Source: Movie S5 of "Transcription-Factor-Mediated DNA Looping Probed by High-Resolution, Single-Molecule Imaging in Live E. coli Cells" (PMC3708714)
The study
The authors label two sites on the E. coli chromosome in different colours and measure their separation in living cells, to ask whether and how the phage lambda repressor CI loops the DNA between the operators OR and OL, 2.3 kb apart.

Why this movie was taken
It is a typical long recording of strain λOR3−, which carries the OR-to-OL segment with a mutation preventing CI binding at OR3. TetR-EYFP binds three tetO sites beside OR; LacI-mCherry binds three lacO sites beside OL. Top left: EYFP alone; top right: mCherry alone (both greyscale). Bottom: overlay, twice as large, EYFP green and mCherry magenta (overlap looks white) on an inverted brightfield image of the cell; fluorescence there is background-subtracted and bandpass filtered. Thirteen consecutive frames, 10 per second, shown in real time; the sequence repeats 5 times, so jumps back are replay. Cells on agarose at about 25°C. Scale bar 2 µm in the overlay (the same length is 4 µm in the small panels).

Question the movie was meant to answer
Where do the two labelled DNA sites lie relative to each other in this strain, and does this change over about a second?

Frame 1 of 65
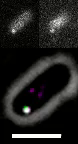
This E. coli cell carries the lambda OR and OL operators 2.3 kb apart on its chromosome, with TetR-EYFP marking the DNA beside OR and LacI-mCherry marking the DNA beside OL. From other work, CI dimers bind cooperatively at each operator, and dimer pairs at OR1–OR2 and OL1–OL2 can join into an octamer that closes the intervening DNA into a loop. An OR3–OL3 bridge normally adds to this and helps CI repress its own promoter, PRM. The OR3 mutation removes that bridge but should leave the octamer possible. The recording follows the marker separation every 0.1 s, to ask whether the operators stay close or drift apart.

At this moment the two sites lie close together near one cell pole, where the EYFP and mCherry foci largely overlap, with EYFP extending slightly to one side. Stretched B-DNA of this length would span nearly 800 nm, so the segment is clearly compact. A CI loop would produce this, but so could supercoiled, crowded, unlooped DNA, and one blurred, noisy image cannot separate them. The single paired focus suggests one copy of the locus, or unresolved sisters. Unbound reporter fills the rest of the cell, and the faint mCherry-only flecks near midcell are probably LacI-mCherry off its operators, or noise.

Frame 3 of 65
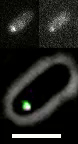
The two operator-flanking sites stay together as one small piece of chromosome, and over 0.2 s the whole piece moves. Both markers travel about 0.1 µm away from the pole and, at the same time, roughly another 0.1 µm from one side wall toward the cell's long axis. A shift shared by two separately detected markers, and well above their localisation error, is real motion of the locus, probably nucleoid jostling. The diffuse reporter filling the cell does not move with it, which argues against drift of the whole cell.

Within the pair, LacI-mCherry first spreads around the shared focus, then TetR-EYFP broadens toward the opposite side wall, leaving OL about 0.05 µm away across the cell. That offset could be reorientation of the DNA, but photon noise from so few fluorophores could produce much of it, so it is not evidence of a loop opening. The larger, brighter EYFP spot may reflect motion during exposure, fluorophore blinking or nearby unbound TetR-EYFP. The midcell mCherry flecks largely fade within 0.1 s, which favours unbound reporter or noise over a second stably labelled locus.

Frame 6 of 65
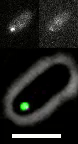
The OR and OL sites come back into near-complete register and stay close, all within 0.3 s, although OL's signal fades at the end. TetR-EYFP and LacI-mCherry first coincide in one compact focus near the pole. The sideways EYFP extension is gone, so it was probably transient blur or unbound reporter rather than a lasting DNA conformation. At the end a small mCherry remnant shows beyond one flank of OR, which looks like the sites parting. The fitted centre of the dim OL focus is, however, still within about 0.05 µm of OR, so the visible edge is only the part of OL's signal that a very bright OR focus does not cover.

LacI-mCherry has lost about 40% of its focus brightness in 0.1 s while EYFP stays bright. With only three lacO sites, bleaching, blinking or unbinding of a few LacI-mCherry molecules could do this. Opening of a CI loop is therefore not indicated. A 2.3 kb segment probably also rearranges well within 0.1 s, so unlooped DNA could average to such close contact. The locus hardly moves across the cell now and edges up to 0.05 µm back toward the pole.

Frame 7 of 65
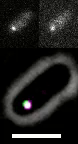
The OL site regains its signal right beside OR, and the two sites move together. LacI-mCherry is again a strong focus that overlaps most of the TetR-EYFP spot, with centres about 0.04 µm apart, no different within error from 0.1 s earlier when OL was dim. Permanent bleaching cannot explain the earlier dimming, contrary to one option I gave. Fluorophore blinking or a noise-limited fluctuation is more likely, since LacI usually stays on its operators far longer than 0.1 s.

Both markers step about 0.1 µm away from the pole, far more than their localisation error, as expected if the whole locus was jostled within the nucleoid. This persistent proximity fits a CI-closed loop held by the OR1–OR2/OL1–OL2 octamer, but compact, unlooped DNA would also give such an offset.

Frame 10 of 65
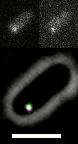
The OR and OL sites stay paired through this 0.3 s and then shift together. TetR-EYFP and LacI-mCherry are first nearly concentric and still overlap strongly 0.1 s later, while the pair makes small shared moves of about 0.05 µm toward the pole and back. In the last 0.1 s both foci move roughly 0.1 µm across the cell's short axis, toward the side wall near which the locus began. A step of this size seen in two separately detected markers is well above noise, and the diffuse TetR-EYFP that fills the cell does not shift with it. The chromosomal locus was therefore probably jostled within the nucleoid, carrying both operators.

The residual offset, about 0.04 µm or less, keeps changing direction no more than localisation error alone would cause. Both foci also end about a quarter to a third dimmer but not smaller; slight defocus of the locus could dim them together, as could blinking or bleaching. After about 0.9 s, no separation has appeared. That is compatible with a loop held by the CI octamer without OR3, but shared motion would also occur in compact, unlooped DNA.

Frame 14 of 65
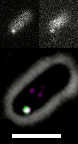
The OR and OL sites remain neighbours through the last 0.3 s of recording, ending about 1.2 s with no separation. TetR-EYFP and LacI-mCherry largely overlap throughout, their centres about 0.04 µm apart or less, while their relative strength flips: EYFP dominates first, then mCherry brightens and EYFP weakens. mCherry's recovery argues against bleaching or defocus as the whole cause of its earlier dimming. EYFP's fall is different, because the diffuse TetR-EYFP has also lost about 40% of its signal since the start, so bleaching contributes. An EYFP fleck away from the locus lasts one frame, but within about 0.1 µm of the place where one showed at 0.1 s. TetR-EYFP bound nonspecifically, noise on a slightly brighter patch or a weakly labelled second copy could explain that, and no mCherry lies beside it.

The final jump toward the pole, with the midcell mCherry flecks returning, is the replay restarting, not DNA motion. From start to finish the locus has moved only about 0.1 µm, although it wandered over roughly 0.15–0.2 µm in between, as expected for a nucleoid-confined site. Diffuse mCherry has lost about two-thirds or more of its signal, probably through bleaching.

A CI octamer loop without OR3 could explain this proximity, but distinguishing it from compact, unlooped DNA requires separation distributions from many cells, including a non-looping control.

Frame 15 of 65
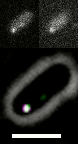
This is the replay's second time point, 0.1 s after the start, so it adds no independent evidence on looping. The OR and OL sites stay paired near the pole. LacI-mCherry shows on both flanks of the shared focus, more strongly on one. A single OL site cannot sit on both sides of OR, so this broadening is probably blur from motion during the exposure, nearby unbound LacI-mCherry or photon noise.

The diffuse LacI-mCherry pool is dimmer by roughly 15% after this one interval, while diffuse TetR-EYFP hardly changes, and the midcell flecks vanish. Ordinary bleaching of the unbound pool would do this. The flecks were probably noise on that brighter background or unbound LacI. A faint TetR-EYFP fleck now appears away from the locus, without mCherry beside it, so it gives no support for a second labelled copy.

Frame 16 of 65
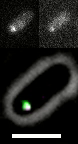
The OR and OL sites remain a single close pair while the locus steps away from the pole and away from one side wall, by about 0.1 µm for OR and 0.07 µm for OL. This is the replay's third time point, so it adds no independent test of looping. The shared part of the step is several times the localisation error and is probably the nucleoid jostling the locus. LacI-mCherry now overlaps the flank of TetR-EYFP toward one side wall, while EYFP broadens toward the opposite wall, leaving the centres about 0.05 µm apart across the cell. Thermal tumbling of the DNA could do this with or without a CI loop, and so could EYFP's lopsided broadening plus localisation error.

The EYFP fleck away from the locus is gone. A barely visible mCherry fleck lies at nearly the same place, but the underlying mCherry signal there is no stronger than in later frames without a fleck, so it gives no support for a second labelled copy.

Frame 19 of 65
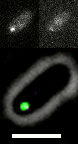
The OR and OL sites pass from nearly complete overlap to a small offset of about 0.05 µm or less. This replays the first 0.3–0.5 s, so it is not a second, independent event. TetR-EYFP and LacI-mCherry first merge into one compact focus. A faint mCherry edge then appears toward one side wall while OL is still bright, and it remains there as the mCherry focus fades. A small shift in DNA orientation could have begun before the dimming, but the change is about as large as the localisation error. At 0.5 s OL's focus is about 40% dimmer and stands only modestly above the unbound LacI-mCherry in the rest of the cell, so its position is least reliable then. Even so, its centre stays beside OR, which argues against reading this as a CI loop opening.

The midcell mCherry flecks shift by roughly 0.1–0.4 µm between frames, while the paired locus moves much less. Unbound reporter or noise fits them better than a second labelled copy.

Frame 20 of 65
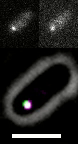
The OR and OL sites are a close pair and keep the same orientation, with OL toward one side wall and OR toward the other. This replays the step at 0.5–0.6 s, so it is not a second event. LacI-mCherry's recovered focus lies on the same flank of TetR-EYFP as the faint edge did while it was dim, and the centres stay about 0.04 µm apart. OL therefore regained brightness without coming measurably closer. An orientation held for 0.2–0.3 s would not prove a CI loop, because slow turning of the surrounding nucleoid could do the same, as could localisation error or a small fixed misalignment between the two channels.

The OR marker moves about 0.1 µm away from the pole, and OL, located less precisely while it was dim, moves by the same amount. That favours motion of the whole locus within the nucleoid.

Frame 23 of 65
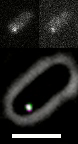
The OR and OL sites stay paired, with centres within about 0.04 µm, while the direction of their small offset wanders. This replays 0.6–0.9 s, so it is not new evidence on looping. LacI-mCherry first becomes concentric with TetR-EYFP, then reappears on a different flank, and finally turns again relative to OR. A fixed misalignment between channels would not change direction, but these changes are close to what localisation error gives, so tumbling of the DNA need not be invoked.

In the last 0.1 s both markers step about 0.1 µm toward one side wall. The diffuse TetR-EYFP filling the cell shows no matching shift, which favours local motion of the chromosome over movement of the whole cell. Both foci are dimmer after the step, and OR's is perhaps slightly broader. The OR site may have moved during the exposure, the locus may have shifted slightly out of focus, or unbound TetR-EYFP and photon noise may have broadened it.

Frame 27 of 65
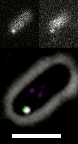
The OR and OL sites finish the recording, at 1.0–1.2 s, as one close pair before the replay restarts, so this adds no independent event. TetR-EYFP first bulges toward the pole. LacI-mCherry then shows on both flanks of OR because OR's EYFP focus has weakened, while OL's own focus is compact and bright. In the last exposure the two are nearly concentric.

This final proximity is more trustworthy for OL than its position at 0.5 s, because bound LacI-mCherry now stands well above the faded diffuse signal, although OR's EYFP is weaker. It still fits either a CI octamer loop or compact, unlooped DNA.

The restart brings back strong diffuse mCherry-channel signal, yet the OL focus gains little. Ordinary bleaching should also dim bound mCherry, and in other recordings from this study, made with the same labels, the bound foci do fade roughly in step with the diffuse signal. Chance survival of a few bound fluorophores is therefore the simplest reading here, and fast-fading autofluorescence is not needed.

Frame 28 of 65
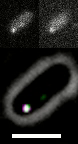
The OR and OL sites stay paired while the locus makes a shared step of about 0.07 µm, away from the pole and away from one side wall. This is the third pass through the same first interval, so it adds no new evidence on looping. TetR-EYFP changes from bulging toward one side wall to extending toward midcell, and LacI-mCherry becomes strongest on the opposite flank, but the centres stay within about 0.03 µm and the change in their offset is within localisation error. It says nothing about a CI loop.

The diffuse mCherry-channel signal falls by roughly 15% while the OL focus holds or stands out better, and the diffuse EYFP signal hardly falls. A general loss of focus is therefore unlikely. Bleaching of the unbound LacI-mCherry pool fits, with the few bound molecules escaping by chance; a contribution from fading autofluorescence remains possible.

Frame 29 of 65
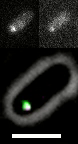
The OR and OL sites stay within about 0.05 µm of each other as the pair shifts away from the pole and across the cell. This replays the 0.1–0.2 s step, so it is not a new test of looping. Both markers move about 0.06 µm along the cell, and both also move toward the same side wall, TetR-EYFP by about 0.09 µm and LacI-mCherry by about 0.04 µm. The shared motion is probably the nucleoid jostling the whole locus. The extra EYFP movement could be DNA tumbling, but EYFP's focus also broadens lopsidedly toward that wall, which would pull its centre that way. Neither requires a CI loop to open or close.

The OL focus keeps its brightness within error and the diffuse mCherry-channel signal changes little.

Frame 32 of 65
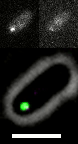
The OR and OL sites close up and stay within about 0.05 µm, with different markers shifting slightly at each step. This is the third pass through 0.2–0.5 s, so it is not a new event. OL's LacI-mCherry first moves about 0.06 µm onto TetR-EYFP, which hardly shifts, perhaps because EYFP's lopsided spread had displaced its apparent centre. The EYFP centre then edges poleward by about 0.05 µm while mCherry moves less, and finally EYFP nearly holds still as mCherry fades and a remnant shows toward one side wall. Such unequal shifts could come from DNA tumbling within a nucleoid-confined locus, or from broadening and the localisation error of so few fluorophores.

At 0.5 s OR's EYFP focus is compact and bright while OL's has lost about 40% of its brightness but remains beside OR. The locus therefore probably stayed in focus, and the dimming is specific to LacI-mCherry, as blinking of a few molecules would produce. The mCherry edge gives no evidence that a CI loop opened.

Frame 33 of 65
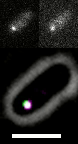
The OR and OL sites are a close pair, and the locus shifts about 0.1 µm away from the pole. This is the third pass through 0.5–0.6 s, so OL's return to brightness is not a new looping event. TetR-EYFP stays compact and moves mainly along the cell's long axis, and LacI-mCherry makes the same step beside it, with centres about 0.04 µm apart both before and after. The step is much larger than the localisation error, which is roughly 0.01–0.02 µm. Nucleoid jostling of the whole locus can account for it without a CI loop forming.

The OL focus nearly doubles in brightness without a matching rise in the diffuse mCherry-channel signal, so the recovery is local to the operators. Fresh LacI-mCherry binding is unlikely, because in living E. coli a single LacI dimer takes several minutes to find an operator (PMC4402528), and even many molecules would rarely arrive within 0.1 s. Blinking of a few bound molecules is likelier.

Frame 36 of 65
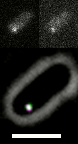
The OR and OL sites hold nearly still as a pair for 0.2 s, then step together by about 0.1 µm toward one side wall. This is the third pass through 0.6–0.9 s, so it adds no new looping event. The earlier shared shifts, toward the pole and back, are only about 0.04–0.05 µm, so the last step stands out and is far larger than localisation error. The nucleoid probably jostled the whole locus.

The internal arrangement changes less. TetR-EYFP and LacI-mCherry are first concentric, then EYFP protrudes poleward, and after the step it lies more toward midcell. The centres stay within about 0.04 µm, so noise could produce these changes with the CI loop open or closed, and DNA tumbling is not required.

At the end both foci are dimmer, OR's by about a quarter and OL's by about a third, and neither has broadened clearly. Slight defocus of the locus, blinking or bleaching could each dim both.

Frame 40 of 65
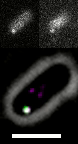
The OR and OL sites finish the recording as one close pair, and the locus settles slightly back toward the pole. This is the third pass through 0.9–1.2 s, so it adds no new test of looping. Both markers stay together, ending about 0.03–0.05 µm nearer the pole through steps of about 0.02–0.07 µm, and the locus keeps its new place toward one side wall. That fits a nucleoid-confined locus, with the CI loop open or closed.

The overlay turns from TetR-EYFP-dominated to LacI-mCherry-dominated because OR's EYFP focus weakens and OL's brightens at 1.1 s, not because the sites rearrange. The restart brings back a brighter EYFP focus and much stronger diffuse EYFP, which had lost about 40% over the recording, so bleaching accounts for much of OR's dimming. OL differs: its focus ends about as bright as it began, although the diffuse mCherry-channel signal has fallen by two-thirds or more. With so few bound molecules, chance survival can explain this.

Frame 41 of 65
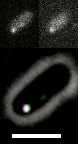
The OR and OL sites stay within about 0.03 µm of each other while the locus moves. This is the fourth pass through the first 0.1 s, so it adds no new test of looping. TetR-EYFP and LacI-mCherry share a shift of about 0.07 µm, obliquely away from the pole and toward the cell's long axis. Each marker is located to about 0.01–0.02 µm, so this is probably real motion, with nucleoid jostling carrying both sites whether the CI loop is open or closed. The apparent flip in their arrangement is within localisation error.

The faint EYFP fleck, about 0.8–0.9 µm from the locus, needs care. A freely diffusing TetR-EYFP should spread over much of the cell within 0.1 s, so unless the exposure was very short, photon noise or brief nonspecific DNA binding is likelier than a passing unbound reporter. A similar fleck returns at almost the same place at 1.0 s, which makes pure chance less certain, but no mCherry marks it as a second copy. The midcell mCherry flecks fade after one frame and fit noise better.

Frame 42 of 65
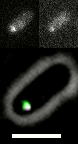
The OR and OL sites stay paired with centres about 0.05 µm apart as the locus moves away from the pole and toward one side wall, and the change in their arrangement comes largely from OR's signal spreading. This is the fourth pass through 0.1–0.2 s, so it adds no new test of looping. TetR-EYFP still overlaps LacI-mCherry at one end but now reaches toward one side wall, while OL's focus gets no wider. Lopsided broadening alone would pull the EYFP centre sideways, so the apparent rotation of OR about OL may be overstated.

If both channels were exposed together, movement of the whole locus should smear both markers, so it does not easily explain a spread seen mainly in EYFP. OR swinging on flexible DNA around a steadier OL could, and so could nearby TetR-EYFP bound nonspecifically or photon noise. OL's weak signal could also hide its own blur, so none of this indicates that a CI loop opened.

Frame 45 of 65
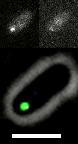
The OR and OL sites gather into near-complete overlap and then show a small offset as OL's signal fades. This is the fourth pass through 0.2–0.5 s, so it adds no new test of looping. TetR-EYFP's lopsided spread collapses into a compact focus within one exposure. OR swinging on flexible DNA remains possible, but such brief spreading fits photon noise or briefly bound nearby TetR-EYFP equally well.

LacI-mCherry stays strong for two exposures, and then loses about 40% of its brightness in the last 0.1 s, while OR stays compact and bright. The drop exceeds the measurement error, so blinking of a few bound molecules explains it better than photon noise alone. What remains of OL still overlaps OR's inner flank, with its centre about 0.04 µm from OR's. The visible mCherry edge marks only the part beyond OR, not OL's centre, so the case for a CI loop opening is weak.

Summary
In this E. coli cell, TetR-EYFP marks chromosomal DNA beside OR and LacI-mCherry marks DNA beside OL, 2.3 kb away. From other work, CI bound at OR1–OR2 and OL1–OL2 can form an octamer that closes a loop, which normally brings OR3 and OL3 together as well (PMC5880393); the OR3 mutation should remove only the second bridge.

At 0 s the two sites form one overlapping pair near a cell pole, toward one side wall. In the first 0.2–0.3 s the pair moves about 0.1 µm away from the pole and more than 0.1 µm across the cell, to near its long axis. At 0.5 s OL's focus dims by about 40% beside a bright OR focus but stays next to it; by 0.6 s OL is bright again and the pair has stepped another 0.1 µm away from the pole. At 0.9 s both markers step about 0.1 µm back toward the first side wall, and they finish there, close together, at 1.2 s. The shared steps exceed localisation error and are not followed by the diffuse reporter, so nucleoid jostling probably explains them. The later passes are replays of this single 1.2 s recording.

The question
The movie answers this partly. In this cell OR and OL lie within about 0.05 µm of each other throughout, as at 0 s (frame 1), 0.6 s (frame 33) and 0.9 s (frame 23), far closer than the nearly 800 nm of stretched DNA. Their offset varies by about 0.025 µm, no more than localisation error predicts, so I found no change in separation or orientation that stands out over 1.2 s. The apparent parting at 0.5 s (frame 45) is OL dimming, not moving away. Measured the same way, one pair in each of the study's two ΔOL movies wanders more, by about 0.04 and 0.06 µm, and one of them sits about 0.1 µm apart. That contrast is what a loop here would give, but one cell per strain cannot establish it. Whether CI holds a loop remains unanswered: compact, unlooped DNA could look the same, and rearrangements faster than 0.1 s would be averaged. Frame 14 only restarts the sequence.

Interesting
First, the locus moves in distinct shared steps of about 0.1 µm yet stays within a region roughly 0.2 µm across near one pole. This could reflect nucleoid confinement. I am fairly confident of the confinement over 1.2 s, but not of copy number: a faint EYFP fleck appears twice at nearly the same place, at 0.1 and 1.0 s, without mCherry. It could be nonspecific binding, noise or a poorly labelled second copy. Longer tracking with a nucleoid stain and a replication marker would test this.

Second, OL's focus fluctuates, most strongly at 0.5 s, and recovers within 0.1 s while OR stays bright. Unbinding and rebinding is unlikely, since a single LacI needs minutes to find an operator (PMC4402528). Blinking of a few LacI-mCherry molecules is likelier, but mCherry's well-measured dark state lasts only about 1 ms (PMC13034455), so a longer-lived one would be needed; my confidence is moderate. A larger lacO array, a more photostable fluorophore and fixed cells would help separate these.

Third, diffuse mCherry-channel signal falls steadily, by roughly 15% in the first 0.1 s and by two-thirds or more over 1.2 s, while OL's focus ends about as bright as it began. In the study's other movies bound foci mostly fade along with the diffuse signal, so chance survival of a few bound molecules is the simplest explanation here; fading autofluorescence could contribute. Cells lacking LacI-mCherry, imaged identically, would reveal the autofluorescence decay.

